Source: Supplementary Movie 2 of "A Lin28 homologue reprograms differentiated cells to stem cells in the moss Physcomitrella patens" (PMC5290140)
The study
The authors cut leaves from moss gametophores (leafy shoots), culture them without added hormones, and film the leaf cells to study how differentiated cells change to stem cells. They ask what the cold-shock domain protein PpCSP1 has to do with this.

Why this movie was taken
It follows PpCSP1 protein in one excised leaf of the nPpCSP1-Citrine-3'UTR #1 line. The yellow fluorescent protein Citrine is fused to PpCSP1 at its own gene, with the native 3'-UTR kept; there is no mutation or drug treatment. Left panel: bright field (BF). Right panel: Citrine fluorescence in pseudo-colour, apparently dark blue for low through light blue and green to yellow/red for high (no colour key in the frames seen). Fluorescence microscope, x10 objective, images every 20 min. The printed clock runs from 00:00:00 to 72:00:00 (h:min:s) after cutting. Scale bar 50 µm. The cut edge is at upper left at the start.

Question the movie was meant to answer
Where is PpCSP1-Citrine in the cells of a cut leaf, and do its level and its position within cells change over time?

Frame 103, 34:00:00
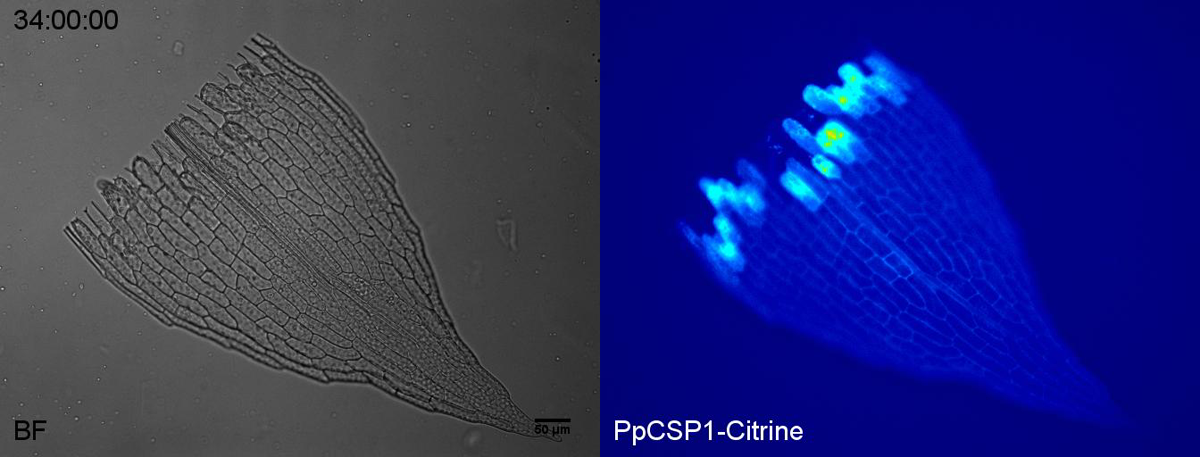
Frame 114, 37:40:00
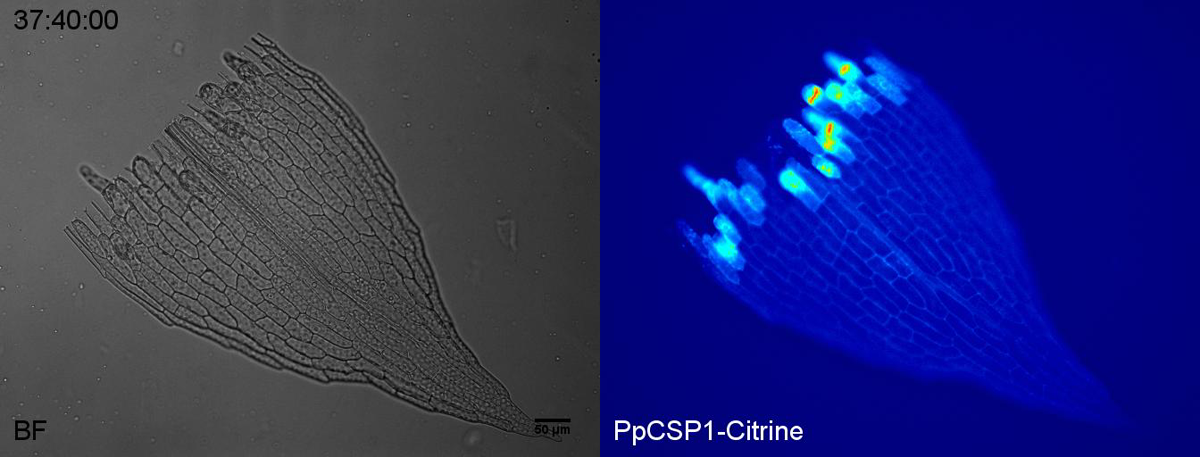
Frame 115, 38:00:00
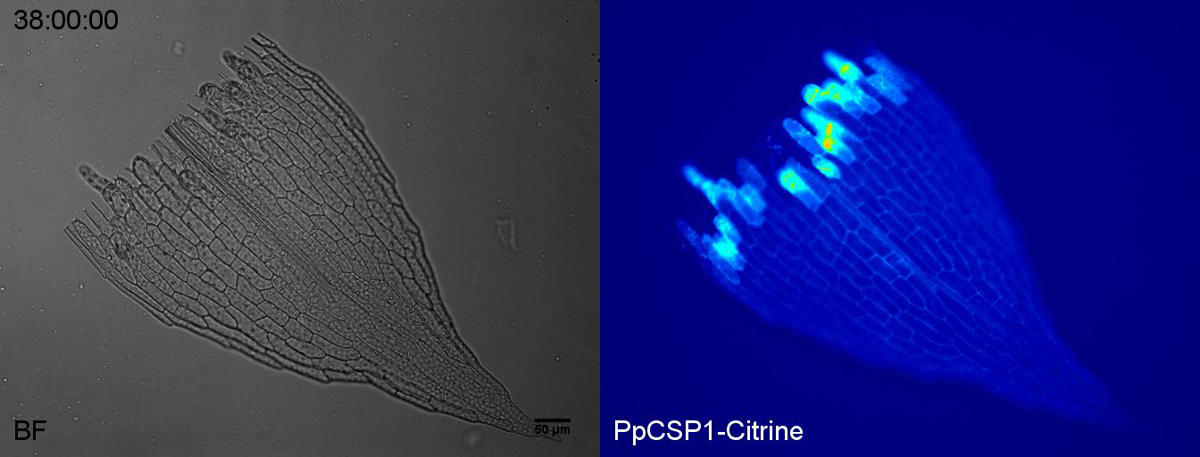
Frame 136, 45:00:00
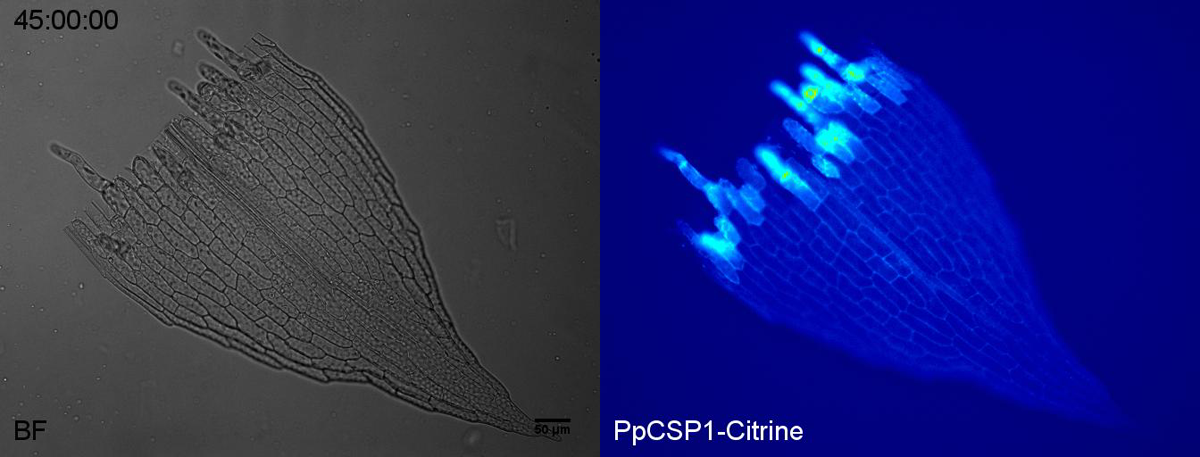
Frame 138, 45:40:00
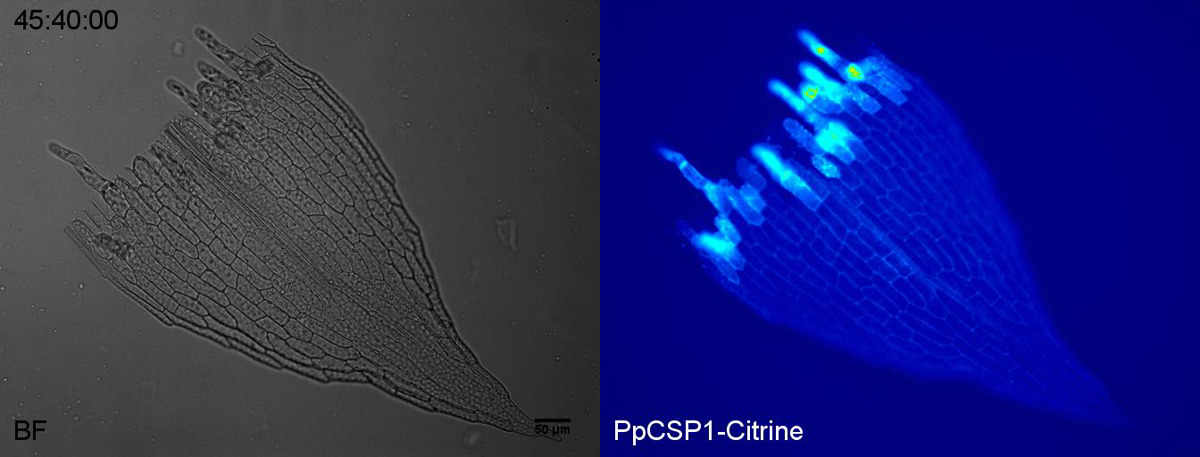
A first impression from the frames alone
PpCSP1 condenses into a round spot, then a crosswise bar, then a thin line in dividing cells. Seen: at 37:00 two cells hold intense round foci. Within 20-40 min these become bars across the cell, and the third cell's sharp bar at 37:40 is a thin line by 38:00. In the midrib-flanking filament a bright-field cross-wall later appears at the marked place. Established: spindle, then phragmoplast, then cell plate follow this order. Inference: a cytoplasmic cold-shock domain protein, perhaps with bound RNA, gathers at the division apparatus, which would be unexpected for a translation or RNA-stability regulator. The alternative is passive exclusion of vacuole and chloroplasts from the division site, which would concentrate any cytosolic protein there.

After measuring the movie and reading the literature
Moss stem-cell protein gathers where cells divide
When moss leaf cells turned into stem cells divide, the tagged protein PpCSP1 briefly gathers at the division site, in the clearest cells as a spot, then a bar, then a line; the authors already report this as phragmoplast localisation, and whether it is specific or just pooled cell fluid is untested.

A cut moss leaf regenerates by turning wound-facing cells into dividing, tip-growing stem cells. The first reader saw the tagged cold-shock protein PpCSP1 gather in such cells as a round spot, then a bar, then a thin line.

In the three named cells the first step is real: a spot becomes a bar in 3 of 3. The clearest, the edge cell, goes from a 7.1 by 7.0 pixel spot to an 18.4 by 5.7 bar in 20 minutes, then to a line. The wider claim is weaker. With one fixed rule, spot-then-bar occurred in 12 of 25 bright events, but also at 38 of 150 control points; all three stages occurred in 3 of 25. The two recurrences named by the reader did not pass: the first filament and the midrib-flanking filament showed a spot without a following bar, although a cross-wall later appears near the latter (by eye).

Local gathering as such is not a colour-scale effect. The grey Movies 1 and 5 show it, and in one cell the peak rises and falls while the box mean barely changes. It also appears in Movies 3 and 4. No opened movie lacks the tagged protein, so there is no negative control.

The source paper already reports this. Its text describes phragmoplast localisation with signal left at the septum, citing this movie; Supplementary Fig. 3 arrows it in three cells; the peer-review file shows that a reviewer's remark prompted both. The finding is not new.

Why the protein gathers is untested. The movies hold no tubulin marker, free Citrine or RNA label, and the free sGFP images in Fig. 3 cannot be judged at division sites. Movie 4 has luciferase from the PpCSP1 promoter in the same cells. It rose at 9 of 14 Citrine bursts, against about 20% of control points, but at only 7 of 14 when movement within 12 pixels is allowed for. Citrine was sharper in 5 of 6 cells and less sharp in 1; in one cell it stayed as a line after luciferase had moved into two round bodies. This is one leaf, two-hour steps and non-linear colour scales. A mixture of pooled cytosol and some retention is my first guess, but pure pooling and specific recruitment both remain open.

The nearest other paper opened shows cytoplasmic moss proteins CYR1/2 moving to the phragmoplast. Free Citrine at matched level, imaged each minute with tubulin, would decide.

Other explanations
1. Entirely passive pooling of cytosol (about 0.3). For: luciferase rises at 9 of 14 points. Against: Citrine is sharper in 5 of 6, with a lasting line in 1 cell; but display floors and luciferase blur could create both, and only 7 of 14 rise once movement is allowed for.
2. Specific recruitment, with or without RNA (about 0.25). For: thin bars and lines. Against: no test exists, and luciferase often co-gathers.
3. Display, focus or bleed-through artefact (under 0.05). Against: seen in grey movies, in single cells at different times; luciferase and Citrine patterns differ between divisions. Individual weaker events in Movie 2 may still be colour-table contours.
4. Burst of synthesis as sole cause (about 0.05). Against: local peak rises and falls within 20-40 min with little box-mean change in most of 11 measured events. For: in the Movie 5 cell (467,165) the signal stays raised afterwards.

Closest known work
PMC5290140 (source; opened): same protein, line, movie and conclusion. Left as new: only the luciferase comparison in Movie 4, which is inconclusive, and the round-spot stage, which Supplementary Fig. 3 already pictures without comment. PMC12708537 (opened by passages): moss CYR1/2-Citrine goes from cytoplasm to phragmoplast midzone to the cell boundary, and SpinMi from spindle to phragmoplast; the same kind of relocation, different proteins. Searches on cold-shock or RNA-binding proteins at the cell plate showed no closer case in titles and openings; none of those others was opened.

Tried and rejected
Spot as a colour-table artefact: rejected overall because grey Movies 1 and 5 show gathering, but not for every weak event. Shape rule as an event detector: weak, 12 of 25 against 38 of 150 at control points. Linear bar/cytoplasm ratios in Movie 2: not attempted, the inversion is ordinal. The paper's fall over successive divisions: not tested by lineage; ordinal peaks overlap (184 at frame 112, 188 at 195), which neither supports nor refutes it. Luciferase as proof of passive pooling: rejected, as it is also nuclear and the effect drops to 7 of 14 when movement is allowed for. Grey peaks in Movie 1 and 5 reach display limits in some cells, so amplitudes there are lower bounds.

